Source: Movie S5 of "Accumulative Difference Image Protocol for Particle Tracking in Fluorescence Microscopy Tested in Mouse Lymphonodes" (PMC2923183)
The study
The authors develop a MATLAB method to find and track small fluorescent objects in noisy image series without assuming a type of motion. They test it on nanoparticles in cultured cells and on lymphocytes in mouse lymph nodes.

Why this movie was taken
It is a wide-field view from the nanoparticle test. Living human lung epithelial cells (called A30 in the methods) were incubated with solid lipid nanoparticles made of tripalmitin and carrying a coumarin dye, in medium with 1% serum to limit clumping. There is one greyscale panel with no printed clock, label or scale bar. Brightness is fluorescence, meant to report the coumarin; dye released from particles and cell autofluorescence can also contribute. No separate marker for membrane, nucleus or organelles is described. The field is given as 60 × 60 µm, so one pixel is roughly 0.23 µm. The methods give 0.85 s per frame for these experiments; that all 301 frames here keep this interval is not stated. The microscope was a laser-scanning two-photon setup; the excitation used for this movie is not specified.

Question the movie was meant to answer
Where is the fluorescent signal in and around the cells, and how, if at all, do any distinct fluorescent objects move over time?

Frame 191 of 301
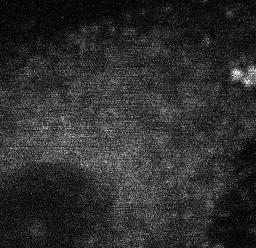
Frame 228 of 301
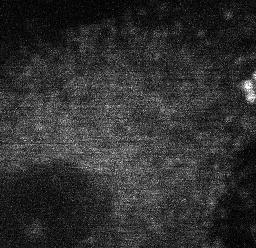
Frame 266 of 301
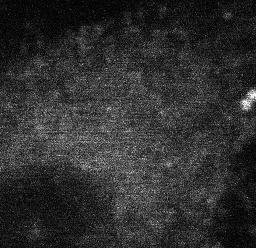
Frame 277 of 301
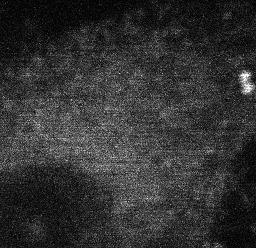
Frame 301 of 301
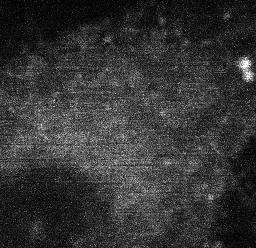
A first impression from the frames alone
Staged, almost straight travel of a coupled pair. Frames and notes: the pair covers about 7 µm with little sideways spread, in a start, stall, fast advance and slower advance, while its axis swings. Established knowledge: free diffusion spreads sideways as much as forward, so it does not readily produce such a line. Inference: a motor pull, local flow, or sliding along an edge or fibre. The swinging axis suggests that if there is a pull it acts through one contact, not on a rigidly held pair.

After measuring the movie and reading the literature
Joined bright pair makes one directed run
In one event, two touching bright spots in a lung cell jiggled in place, travelled nearly straight for about 2.6 times their spacing and stopped, farther than their earlier jiggling readily explains, but what moved them is unknown and none of 11 isolated pairs in a related movie did the same.

What cannot be tested comes first: there is no cytoskeletal marker, drug or cell-free movie, and neighbours beyond the right edge are unseen. The cause is therefore open. What is seen is one event in one pair.

Two touching bright spots keep a spacing of 11.8 px. They jiggle in place, travel 31 px up the image in frames 267-293, 2.6 times their spacing, and stop. At the stated scale this is 7.3 µm at 0.33 µm/s. The visible cell moved by no more than 1 px, and a control shift was recovered. Diffusion with the pair's pre-run steps covers that distance with p=0.00015-0.002, and resampling its real steps gives 0.0045-0.0047. The event was chosen by eye, so diffusion is unlikely but not impossible.

Several measurements go against the first description. Straightness itself is not remarkable: 5-19% of 300-step simulations and 10 of 64 S4 tracks match it. The narrow sideways spread was there before the run, and no increase in anisotropy is shown. Distinct stages are not significant, although the test is weak. The swinging axis is real, 61 degrees early in the run, but rotational jiggle is the same before and during (ratio 1.01, interval 0.68-1.43), and the pivot interval, 0.40-0.80 along the pair, fits its centre. That disfavours a fixed pull at the leading spot and leaves an off-centre tether possible. The path lies over signal near cytoplasm level, so it need not be the outer margin.

In S4, apparently a wider view of the same cell, 9 of 64 isolated single spots move farther than their own diffusion predicts at p<0.01, but two of the three longest runs do not (p=0.051, 0.064). None of 11 isolated pairs there ran comparably. So single-spot runs recur; pair travel does not.

Ordinary cytoskeletal transport is the best single explanation (inference, about 45%); local flow, a push from the off-screen cluster, and sliding on a surface remain. The source mentions directional motion at long times but not this pair in the passages read. The nearest paper opened, PMC9035719, already shows directed transport of particle-loaded vesicles in A549 cells with drug tests. Only the single doublet run is left as new.

Units are uncertain: stated fields of view disagree about twofold or more and Fig 2 and Methods suggest different clocks. Pixel and frame results stand; arguments from absolute speed do not.

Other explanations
1. Free or corridor-limited diffusion chosen after the fact: p=0.0002-0.005 by simulation and step resampling. About 10%.
2. Stage or whole-cell drift: excluded, 0-1 px against 31 px. Below 1%.
3. Local flow, or a push from the larger cluster beyond the right edge: dim spots in the cell stay put, against cytoplasm-wide flow, but S4 suggests more bright spots lie off-screen, so a very local flow or push cannot be tested. About 25%.
4. Sliding on an edge, fibre or cell surface, including actin retrograde flow: fits the corridor. Nominal 0.33 µm/s is about 9 times the 2.2 µm/min of HPV-16 on protrusions, but scale and clock are too uncertain to exclude it. About 20%.
5. Pull through one contact (reader's inference; overlaps the others): not shown. The pivot minimising lateral steps is at 0.65 of the way from leading to trailing spot in frames 267-293 (interval 0.40-0.80), 0.575 in 272-293 (0.30-0.75), 0.525 before (0.28-0.78). That fits turning about the centre and disfavours a fixed pivot at the leading spot, but permits an off-centre or soft tether. The trailing spot wanders less sideways (0.14 µm) than the leading one (0.43 µm). The swinging axis is seen; it does not identify a contact, since rotation is as large without a run.

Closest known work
NEAREST: PMC9035719 (opened, passages): 100 nm particles inside endocytic vesicles of A549 cells make directed lateral runs, more super-diffusive at the periphery, linked to microtubules by drug tests. Same: runs of particle-loaded bodies in lung epithelial cells. Left as new: only that a touching doublet is seen to run as a unit, once.
PMC2923183 (source, opened): directional motion at long times in general; no pair or orientation analysis.
PMC5249096 (opened, passages): nanoparticle tracks in live cells mix normal, confined and directed segments; mean directed speeds 0.511 and 0.119 µm/s in two data sets.
PMC2518865 (opened, passages): HPV-16 switches from diffusion to linear motion on actin protrusions at 2.2 µm/min, and diffuses almost one-dimensionally along them.
PMC5638882 (opened, passages): orientation of rod cargo during uptake and transport; differs in single engineered rods.
Doublet-specific searches gave no closer title; that is a limited search.

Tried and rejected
Stage drift and duplicate frames: excluded. Stages: not significant, low power. One-contact pull at the leading spot: disfavoured; other contacts open. Extra anisotropy during the run: not shown. Repeat by other pairs: 0 of 11 in S4; the isolation filter excludes pairs in crowds and the search was not shown to recover a known running pair, so this zero is only suggestive. Single-spot tracker on S5 jumps between touching spots and was replaced by the two-Gaussian fit. First S4 tracking allowed swaps, repeated with isolated spots, runs viewed. Block-of-eight resampling: too few blocks. A check failed on a software argument.

